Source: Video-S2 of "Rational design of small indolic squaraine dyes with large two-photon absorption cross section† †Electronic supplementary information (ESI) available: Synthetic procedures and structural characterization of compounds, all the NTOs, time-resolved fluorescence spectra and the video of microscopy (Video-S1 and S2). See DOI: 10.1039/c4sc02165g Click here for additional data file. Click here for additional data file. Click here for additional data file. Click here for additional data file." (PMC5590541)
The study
The authors design and synthesise seven small indolic squaraine dyes (ISD-1 to ISD-7), measure their two-photon absorption, and try one of them, ISD-7, as a fluorescent label in cultured fibroblasts and in living mice.

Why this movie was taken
It is the in vivo imaging test. An emulsion of ISD-7 (dye in benzyl benzoate, Tween-20 and water) was injected into the tail vein of a wild-type C57BL/6 mouse, 8–10 weeks old, under ketamine anaesthesia, and brain blood vessels were imaged by two-photon laser scanning microscopy (780 nm excitation is stated for the cell images). Red is ISD-7 fluorescence from emulsion particles. The vessel walls are not stained; blue dashed lines drawn by the authors outline a stem vessel and two branch vessels. Single panel of time-lapse snaps; frame interval and scale are not stated.

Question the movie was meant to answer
Can individual emulsion particles be followed in brain vessels, and how do they move in each vessel?

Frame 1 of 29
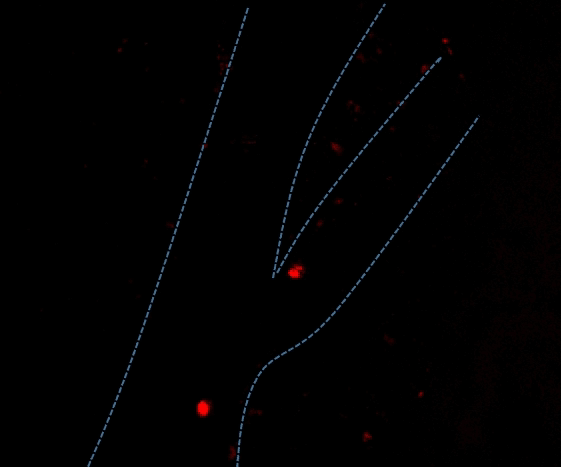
Blood in this anaesthetised mouse's brain runs through a stem vessel joined to two branches, one nearly in line with the stem and one angled away. Endothelium lines such vessels, and heartbeat-driven pressure pushes plasma and red cells through them. Neither wall nor blood is labelled, so ISD-7 emulsion droplets are the only flow tracers. A freely carried droplet should report local blood velocity, fastest near the vessel axis and slowest by the wall, while one that adheres or lodges should stay put. Direction will also tell the vessel type: flow from stem into branches means a dividing arteriole, and the reverse means merging venules.

Two strongly fluorescent particles are in the lumen now, one well inside the stem and one in the mouth of the angled branch, beside the wedge where the branches meet. The second has a dimmer lobe, perhaps a small cluster or a droplet that shifted during the scan. The dark lumen is consistent with dye staying in droplets, but tissue beside the stem looks equally dark, so dilute dye in plasma could be below detection. Fainter spots in the tissue wedge and outside the outlines may be autofluorescent cells or droplets in unmarked capillaries. One frame cannot separate flowing from stuck particles.

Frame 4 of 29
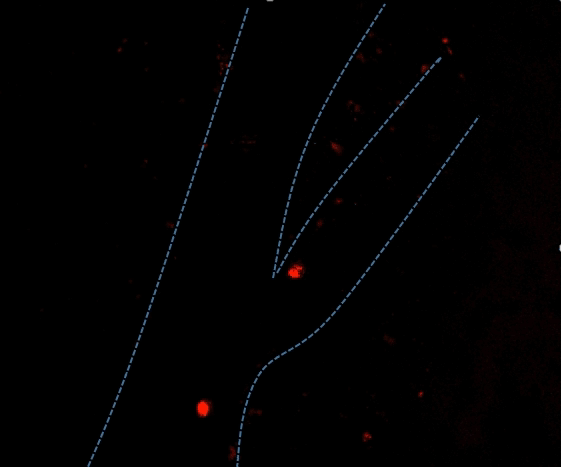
Neither bright ISD-7 particle has moved. The one in the stem and the two-lobed one at the mouth of the angled branch keep their position and shape, and no new droplet enters the lumen. This is not yet evidence that they have stuck or that flow has stopped. Even the faintest spots in the surrounding tissue repeat almost exactly, so the movie may simply be holding one time-lapse snap across these frames.

If these are separate snaps, both particles would have to be attached to endothelium or lodged, since plasma would normally carry a free droplet away quickly in a vessel this wide. The branch particle sits beside the wedge, where in other branching vessels flow divides or merges and slow zones can form, so brief retention there is plausible. The stem particle lies well away from the outlined side walls, but could still touch the wall above or below the imaged plane. Flow direction, and so vessel type, remains open.

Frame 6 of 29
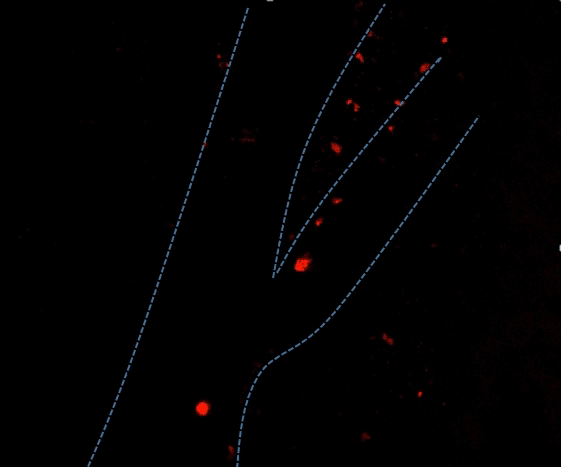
The particle at the mouth of the angled branch has begun to creep into that branch. After a barely measurable first step in frame 5, both its leading and trailing edges shift away from the stem by roughly half its width. The stem particle moves too, but back and forth: it slips away from the branch point by about a quarter of its width in frame 5, then returns by the same amount. Surrounding tissue spots barely shift, so whole-brain movement does not explain these steps. These are new snaps, so the earlier suspicion of a held image no longer applies here.

Steps this small suggest a droplet or cluster rolling along endothelium or caught in slow flow near the wedge, although the unknown frame interval prevents a speed estimate. The branch particle's direction hints at flow from stem to branch, as in a dividing arteriole, but one clear step is weak evidence. The stem droplet's reversal argues against firm lodging and could reflect a loose tether or slow, unsteady flow.

Spots in the wedge brighten in place while several elsewhere dim, probably because breathing or drift shifted the focal plane; they are not newly arrived droplets. Refocusing could also exaggerate the branch particle's step.

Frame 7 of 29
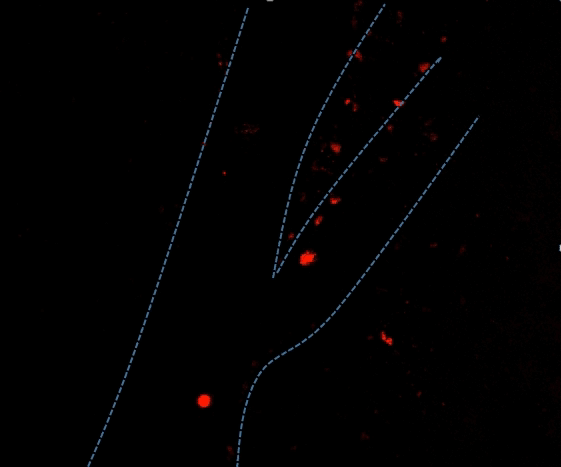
The stem droplet now makes its first clear advance, about half its width toward the branch point and past where it started, so its previous back-and-forth shift has given way to net travel. The branch particle takes another step of similar size deeper into its branch. A faint smear in the in-line branch also shifts away from the stem, while the tissue spots stay within a small jitter, so brain movement cannot account for these steps.

Agreement among the three strengthens the case for flow from stem into both branches, as in a dividing arteriole. Both bright particles stay compact rather than streaked, and each travels less than its own width per snap. Unless the snaps are very closely spaced, that is far slower than blood usually runs in mouse cortical arterioles, where centre-line flow averages several millimetres per second [PMC10362155], so the particles are probably rolling or intermittently sticking along the endothelium, or flow is sluggish here. The stem droplet's wavering followed by an advance fits a loose, intermittent hold, but also unsteady flow.

A small spot newly visible in the in-line branch could be another droplet, but cannot yet be tracked.

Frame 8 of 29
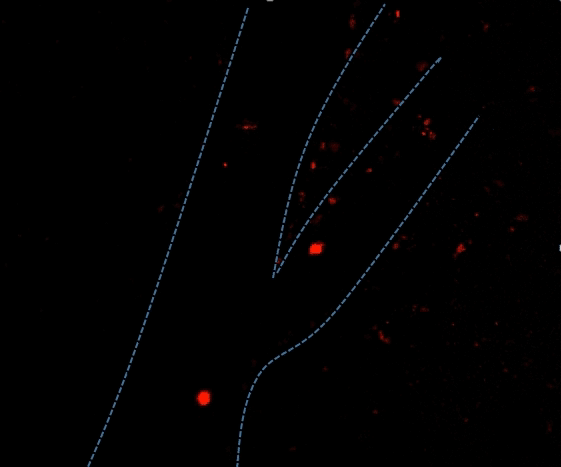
The ISD-7 particle in the angled branch keeps advancing downstream, covering a little under its own width this time, while the stem particle barely gains toward the branch point, its step hardly larger than the tissue jitter. The small spot in the in-line branch can now be followed: it has moved away from the stem by more than twice its own diameter, so it is probably a droplet in flow. That supports the reading of a dividing arteriole feeding both branches.

The particles therefore do not share one speed. The stem particle lies about two-thirds of the way across the lumen, toward the angled-branch side and well clear of either outlined wall, yet in this snap it is slowest. Wall slowing in the imaged plane does not easily explain that. It may be held back by endothelium above or below the focal plane, although slow, unsteady flow remains possible.

The cluster brightening farther along the angled branch was already faintly present. With wedge spots dimming and outside spots brightening, this suggests a focal shift rather than new arrivals. That shift is the largest so far and coincides with the angled-branch droplet's longest step so far, so a longer interval or a new section through a tilted droplet could contribute.

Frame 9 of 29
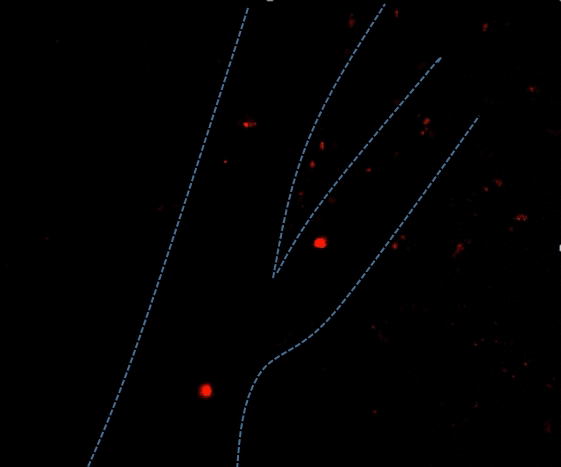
Flow from the stem into both branches continues, but the ISD-7 droplets have traded pace. The stem droplet resumes its advance by about half its width toward the branch point, while the angled-branch droplet, faster last time, takes a step of similar length. Each step runs parallel to the nearby vessel wall, as expected if plasma flow is pushing the droplets along the lumen. In the in-line branch, the small spot and the smear edge only slightly farther downstream, still more than the tissue jitter.

Because the stem droplet sped up as the branch droplets slowed, a shared pulse of flow or an uneven frame interval cannot alone explain the changes. Local, intermittent drag against endothelium or blood cells probably contributes. This also tempers my previous contrast: the stem droplet's slowness was temporary, not a steady difference between vessels.

Many tissue spots dim in place, probably through another slight focal shift.

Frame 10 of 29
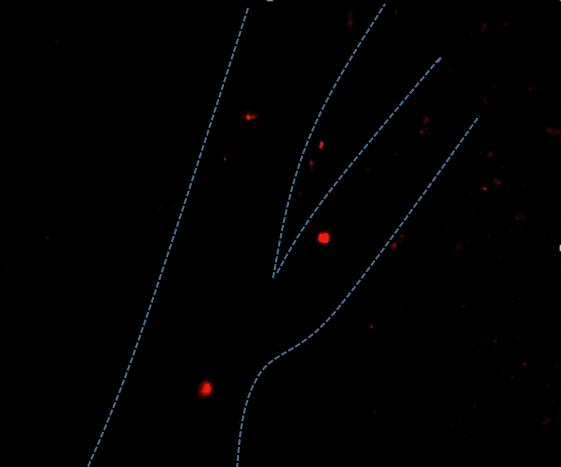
Flow still carries the ISD-7 droplets from the stem into both branches, but their pace is uneven again. The angled-branch droplet advances about half its width, much as before, while the stem droplet stalls, its small step barely clearing the tissue jitter. It has now alternated between stepping and near-pausing over several snaps, which supports intermittent drag, probably against endothelium or blood cells, over a steady speed difference between vessels.

In the in-line branch, the smear travels downstream about three times as far as the small spot, reversing their near-equal progress last time. The spot lies closer to the outer wall, so slower flow there could contribute, as in laminar shear, but one comparison cannot establish a velocity profile. The smear is elongated across the flow, so it is probably a small cluster or out-of-focus droplet rather than a motion streak.

Most tissue spots dim in place, so this probably reflects another focal shift.

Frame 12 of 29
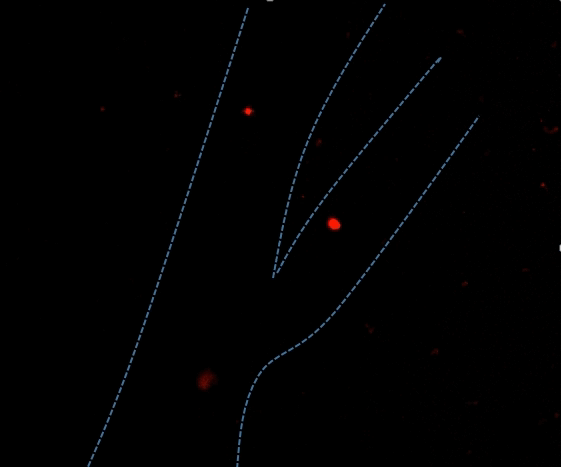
Flow still carries the ISD-7 droplets downstream, but they take turns moving. The stem droplet first advances about two-thirds of its width toward the branch point, stretched along the vessel axis as if moving during the scan, while the angled-branch droplet barely shifts. The branch droplet then makes its longest step so far, about its own width, and the in-line droplet also advances after a hold, while the stem droplet's centre falls back slightly. The stem droplet's mismatch with the other two argues against one shared pulse driving all three, and fits local, intermittent drag.

The stem droplet also becomes faint and diffuse as many tissue spots vanish and others appear, so a larger focal shift, not dye loss, is the likely cause. The angled-branch droplet stays bright, and the in-line smear sharpens into a compact spot, favouring an out-of-focus droplet over a cluster. The droplets therefore probably travel at different depths, where distance from endothelium, and so flow speed, could differ. The small in-line spot is no longer detectable; it may have left the focal plane.

This is the largest focal change yet, and it comes with the branch droplet's longest step. A longer gap between snaps, or a new section through a tilted droplet or cluster, could explain part of that step.

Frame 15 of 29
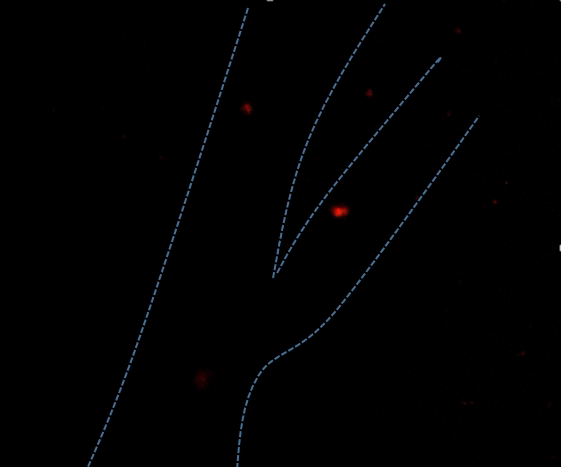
Only the droplet in the angled branch clearly keeps moving downstream. It takes about half its width, nearly pauses, then takes a similar step, staying parallel to the wall. The in-line droplet and the faint stem droplet shift hardly more than the tissue spots, which drift slightly together. The turn-taking I described has therefore lapsed into a longer hold for these two.

The moving droplet's pause need not be adhesion. The tissue spots also barely change in that snap and turn over with both larger steps, so the pause may reflect a shorter interval, or the steps may partly reflect a changing optical section. If the stem feeds the angled branch, plasma must still be passing the stem droplet, so its longer stall suggests local retention, probably against endothelium. The in-line droplet could likewise be adherent, although sluggish flow in that branch remains possible.

In the latest snap all three droplets dim, while some tissue spots vanish and others appear, pointing to a further focal shift rather than dye loss. The angled-branch droplet, no longer saturated, now looks two-lobed obliquely across the vessel axis, so it may be a small cluster, as suspected at the start; that orientation does not suit a flow streak.

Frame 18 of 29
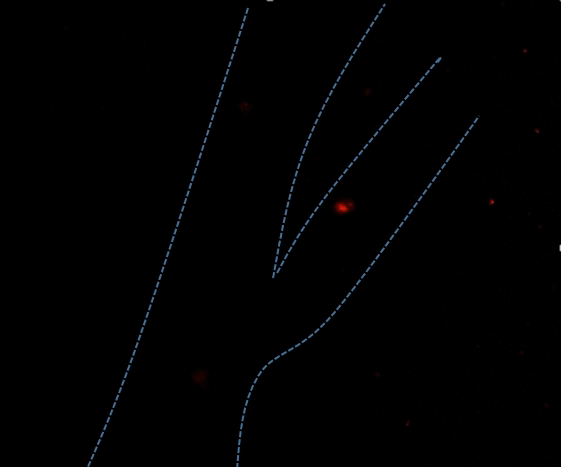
The angled-branch ISD-7 droplet is now creeping rather than stepping. It gains a little downstream in each snap, and together these gains come to less than half its width, although they still exceed the slight shared drift of the tissue spots. Such slow, continuous travel suits a particle rolling or dragging along endothelium better than one carried freely in plasma, though the unknown frame interval leaves sluggish flow possible.

The stem and in-line droplets stay put once that drift is allowed for. The stem droplet's one small advance is undone in the next snap, so it was not transport. Their long hold strengthens the case for adhesion, but cannot show whether plasma still flows past them.

The in-line droplet fades in step with a wedge spot while spots outside the branches appear, so a gradual focal shift is more likely than dye loss. Refocusing may also be revealing the small lobe now clearer on the angled-branch droplet's leading side, consistent with a small cluster.

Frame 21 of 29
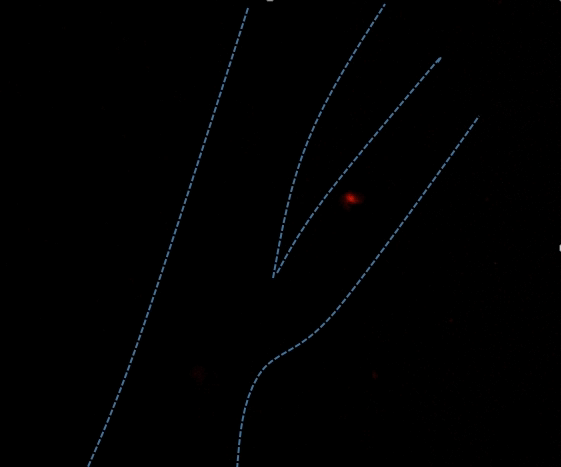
The ISD-7 droplet in the angled branch is still being carried downstream, but unevenly. It barely gains at first, then takes a step of about half its width and a smaller one, roughly four-fifths of its width in all. The few tissue spots still visible drift mostly sideways, away from the droplet's course, so brain drift cannot explain the advance. This weakens my reading of smooth, continuous creep. Drag that grips and releases along endothelium could produce the unevenness, as could pulsing slow flow.

The longest step, however, falls in the snap where the focal plane changes most, with the in-line droplet, the stem droplet and nearly all tissue spots fading while the angled-branch droplet stays comparatively bright. A longer gap between snaps, or a new section through the droplet, could therefore explain the step without any release. A focal change explains the fading better than dye loss or weaker excitation. The in-line droplet fades where it sat, so its disappearance is not evidence that it washed away. The stem droplet's slight shift is too small and blurred to count as transport.

The moving droplet's side lobes also rearrange, with a faint one now trailing. A small cluster turning as it rolls could do this, but so could a new optical section through it.

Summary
Blood pressure drives plasma and cells through this stem vessel and its two branches. With wall and blood unlabelled, ISD-7 droplets are the only tracers. Frames 1–4 show no resolvable movement; frames 1–3 hold one snap. In frame 5 the stem droplet slips back by a quarter of its width, then returns as the angled-branch droplet advances away from the stem. By frame 7 the stem droplet gains toward the branch point and an in-line-branch droplet moves downstream, a pattern that suggests a dividing arteriole. Through frame 12 the droplets advance unevenly, often by turns. In frames 13–21 the stem and in-line droplets nearly hold while the angled-branch droplet steps, creeps and steps again. Between frames 1 and 21 it travels roughly six of its own widths. Frames 22–28 repeat frame 21 exactly, so that stillness says nothing about flow; in frame 29 the droplet gains about a fifth of its width. Tissue spots each brighten and fade once, and background falls overall from frame 4 to 21, so the focal plane probably travels steadily one way. Halting travel may reflect drag against endothelium or blood cells, sluggish flow, uneven timing, or this changing section.

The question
The movie answers this partly. It shows that individual particles can be followed: the angled-branch droplet remains identifiable from frame 1 to 29, and the stem droplet to about frame 21, although faint from frame 12. The in-line droplet is trackable from frame 7 until it fades after frame 19. Net movement of all three is from the stem side toward the branches. From frames 7 to 15, the angled-branch droplet travels about two and a half times as far as the other two, which cover similar distances. With one or two droplets per vessel, no stated interval or scale, and shifting focus, these differences are not reliable measures of each vessel's blood velocity.

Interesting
1. The angled-branch droplet takes its longest steps when tissue spots turn over most (frames 8 and 12) and nearly stops when they hardly change (frame 14). Uneven gaps between snaps, or an optical section moving through a tilted droplet or cluster, could cause this. I have moderate confidence that its steps and pauses are not purely adhesion and release. The stem droplet does not follow this pattern, advancing most in frame 11 with little focal change, so intermittent drag is more plausible there. Time-stamped line scans with labelled plasma and endothelium, plus depth stacks, would test this.

2. The angled-branch droplet travels farthest although its branch is about half as wide as the stem, and it keeps about a quarter of the way across from the wedge-side wall. Flow entering a branch can skew toward the dividing wall, so a favourable flow path or weaker adhesion could explain this. My confidence is low with one droplet. Tracking many droplets with depth and calibrated timing would help.

3. The lumen stays dark between droplets. This allows little dye leakage into plasma but does not show it, since much of the tissue is equally dark on this display; low confidence. Plasma fluorescence and spectra measured over time would test it. Tissue spots could be autofluorescent cells or trapped droplets, which pre-injection imaging could distinguish.

